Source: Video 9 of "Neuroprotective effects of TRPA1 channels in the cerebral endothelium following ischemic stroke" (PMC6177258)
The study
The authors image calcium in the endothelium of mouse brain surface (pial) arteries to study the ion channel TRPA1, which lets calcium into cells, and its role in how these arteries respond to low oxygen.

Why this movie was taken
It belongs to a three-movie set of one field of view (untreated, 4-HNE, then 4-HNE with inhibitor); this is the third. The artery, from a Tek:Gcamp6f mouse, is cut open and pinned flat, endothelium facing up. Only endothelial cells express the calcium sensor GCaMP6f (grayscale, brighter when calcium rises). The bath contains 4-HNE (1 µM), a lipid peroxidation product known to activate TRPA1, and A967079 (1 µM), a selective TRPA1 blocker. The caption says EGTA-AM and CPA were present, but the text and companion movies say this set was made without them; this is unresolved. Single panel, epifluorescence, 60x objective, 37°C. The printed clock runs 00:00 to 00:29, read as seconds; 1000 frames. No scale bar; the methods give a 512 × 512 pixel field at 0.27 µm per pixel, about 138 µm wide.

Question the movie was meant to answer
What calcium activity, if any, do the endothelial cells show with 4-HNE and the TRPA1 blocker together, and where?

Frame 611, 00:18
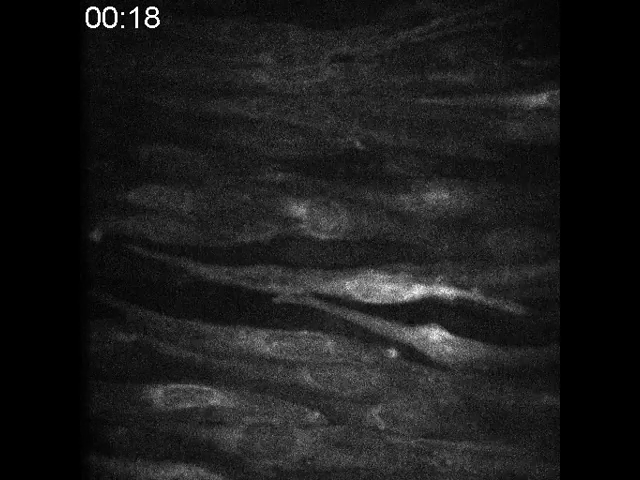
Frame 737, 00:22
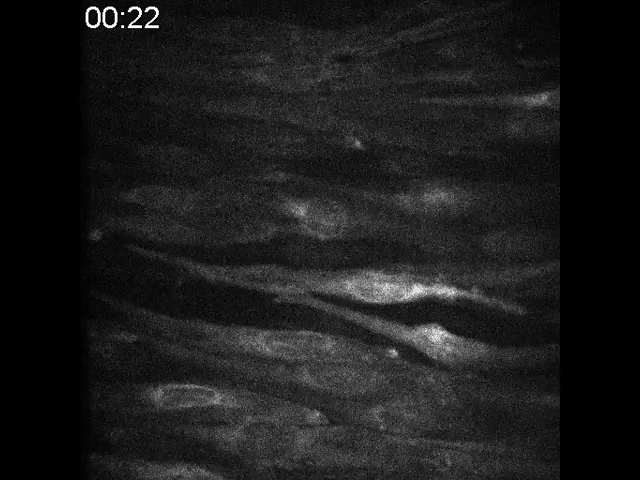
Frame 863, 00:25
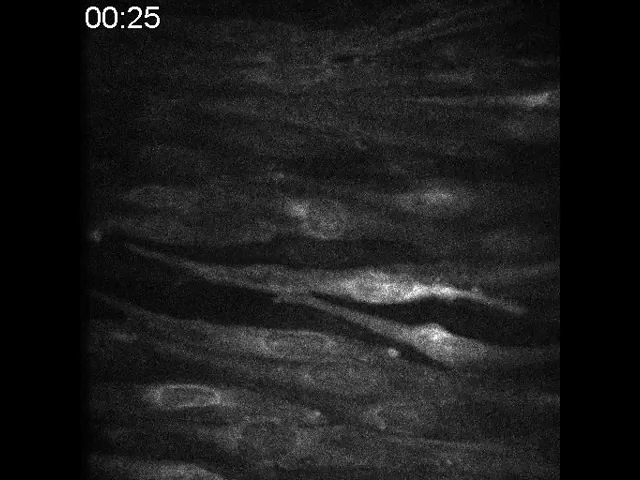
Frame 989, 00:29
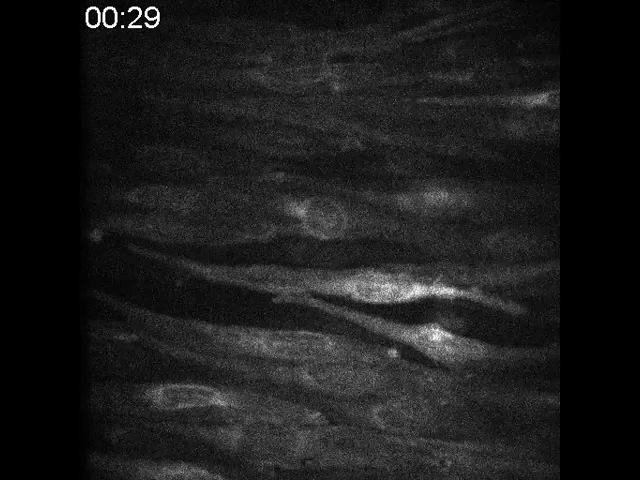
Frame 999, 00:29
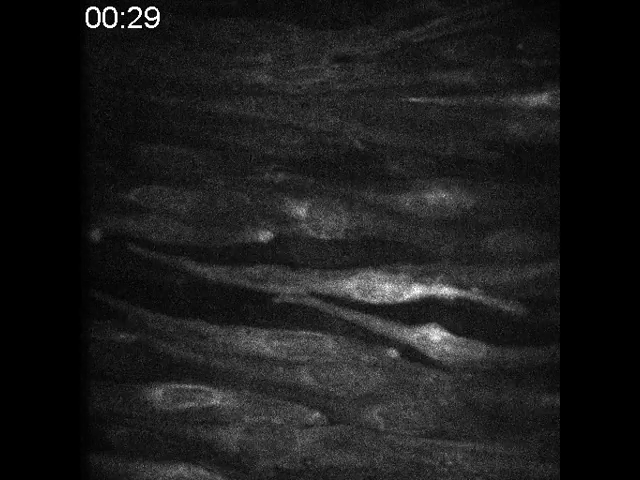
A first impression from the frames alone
A site with no visible core first fires after about 21 s, then repeats at shortening intervals. Seen: a soft rounded patch about 13 µm across is lit in frames 713, 770 and 827. It shows no point-like core, unlike the other strong bursts. The notes time its firings at about 21, 23.0, 24.7, 25.6 (weak), 27.0 and 27.8 s, with none noted earlier. The gaps run from nearly 2 s down to about 1 s. Inference: the cell may have entered an oscillating phase, for example rising IP3 or a channel cluster recovering faster each time. The round, coreless shape could be calcium in or around a nucleus, several clusters firing together, or a compact source on the lower face of the cell blurred by epifluorescence. Only six events were noted, so the shortening gaps may be chance.

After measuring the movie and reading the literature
Late calcium bursts restart from one small point
A spot in an artery-lining cell is silent for 21 seconds and then fires six calcium bursts, five of which clearly begin at the same tiny point and widen into a broad patch, as local calcium release in these cells is already known to do.

What could not be tested comes first: the calcium source, and any effect of 4-HNE or the TRPA1 blocker. No movie applies an IP3-receptor blocker to this field, and the deposited untreated control is not usable (below).

The first reader saw a dim, coreless patch that starts late and then repeats faster. The timing is right, the coreless shape is wrong, and the acceleration is weak.

The spot is silent for 21 s (nothing above 3.1 SD), then fires six main events at 21.3, 23.1, 24.75, 25.8, 27.0 and 27.9 s, plus a very weak one near 27.5 s. It is quiet from about 28 s to the end, and its resting level does not climb.

Five of the six main events begin as a bright point at the same place to within about 1 µm. In roughly a quarter of a second their half-maximum area grows 6- to 13-fold, and the centre moves off the point. Stationary spots injected into quiet frames never grew even 3-fold (0 of 180), so this is spread, not brightening or defocus. The frames cited by the first reader fall after the spread. Against a single origin: the sixth event grows only 2-fold, and the very weak one lies partly off the point. A second nearby site may contribute to those.

The gaps (1.80, 1.68, 1.08, 1.26, 0.78 s) give p=0.042 for a site chosen after the fact. Of 39 repeating sites in five movies, 7 shorten strongly against 2.7 expected, and 2 lengthen. This is exploratory.

Late first firing occurs at 10 of 37 sites in this movie. In the 4-HNE movie the same point fires five times, from 3.3 s, and Fig 2A marks the position in vehicle and inhibitor maps. Three-fold growth is seen at 12 of 17 strong sites here and in part of every independent movie opened. PMC6341391 already describes repetitive, variable, spreading events from single locations in native endothelium, dependent on IP3 receptors. I infer the same mechanism.

A side result matters more. The deposited Video 7, captioned untreated, is the same recording as Video 9 at different brightness: residuals correlate at 0.71-0.84 in all 50 matched frames sampled, against -0.01 for Video 8, and all seven peaks at this site coincide. Its strong sites match the inhibitor panel of Fig 2A, so a wrong file was probably deposited; the figure panels themselves differ. The public set therefore has no independent untreated movie.

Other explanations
1. Compact source blurred by lying out of focus: rejected for 5 of 6 events (about 2%). A sharp point is resolved at onset and stationary injected spots do not grow.
2. Nuclear or perinuclear filling after release: about 30% as an add-on, not as the source. For: oval late patch about 13 x 10 µm with a bright upper rim at the core. Against: no nucleus resolved at rest; untested without a nuclear stain.
3. Several clusters firing with no lead site: about 5% for the five point-led events. A second site is quite possible for the weak ones: off-core signal in frames 899 and 915-919.
4. Cell entering a faster and faster oscillation: about 10%. For: silence then firing, gap trend p=0.042, and across 39 repeating sites in five movies 7 strongly shortening trains against 2.7 expected (p=0.02; mean tau -0.18, p=0.01). Against: only five gaps, site chosen afterwards, 2 strongly lengthening trains, nearby sites may share a cell, events 4-5 are weaker, firing stops at about 28 s, no rise in resting level. A longer recording would be needed.
5. Noise, drift or splice: rejected. Wide-ROI peaks of the three strong events are 35-50 robust SD, the weak ones 7-19; controls flat.
6. Plain TRPA1 sparklets: about 5%; too large, and the caption lists a TRPA1 blocker.

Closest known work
Nearest: PMC6341391 (opened in passages). Native rat mesenteric endothelium: events run from focal rises to partial waves; often a single location gives repetitive events of varying magnitude and spread; 2-APB and caffeine abolish most of them (IP3 receptor). Same: fixed origin, repeats, variable size, spread. Differs: vessel, species, dye, no TRPA1 drugs. Left as new: only the late start with a shortening train, which is weak.
PMC5702060 (opened in passages): HEK puff sites immobile for minutes; new sites keep being discovered with time. Differs: cell type, TIRF, no broad patch.
PMC7139994 (opened in passages): mouse carotid endothelium, median event spread 47-66 µm². Differs: vessel, TRPV4 question.
PMC6177258 (source, opened in passages): counts such transients without this spatial or interval analysis.
PMC7253181 and PMC8302619: abstract only, puffs at stationary clusters.

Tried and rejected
- Earlier firings at low threshold: none above 3.1 SD before frame 690.
- Video 7 as untreated control: void, same recording as Video 9.
- Coreless or defocused source: rejected by onset frames and by 180 injected stationary spots.
- My own first statement that every event starts at the core: narrowed to 5 of 6 main events after a check.
- My own first statement that the site fires from about 1 s in Video 8: corrected; that signal begins at a left-hand neighbour, and the site's own first event is at 3.3 s.
- Interval trend: nominal, depends on event splitting.
- Clustering p of 0.002: not used, because the site was selected for its late start.
- SD map: uninformative.

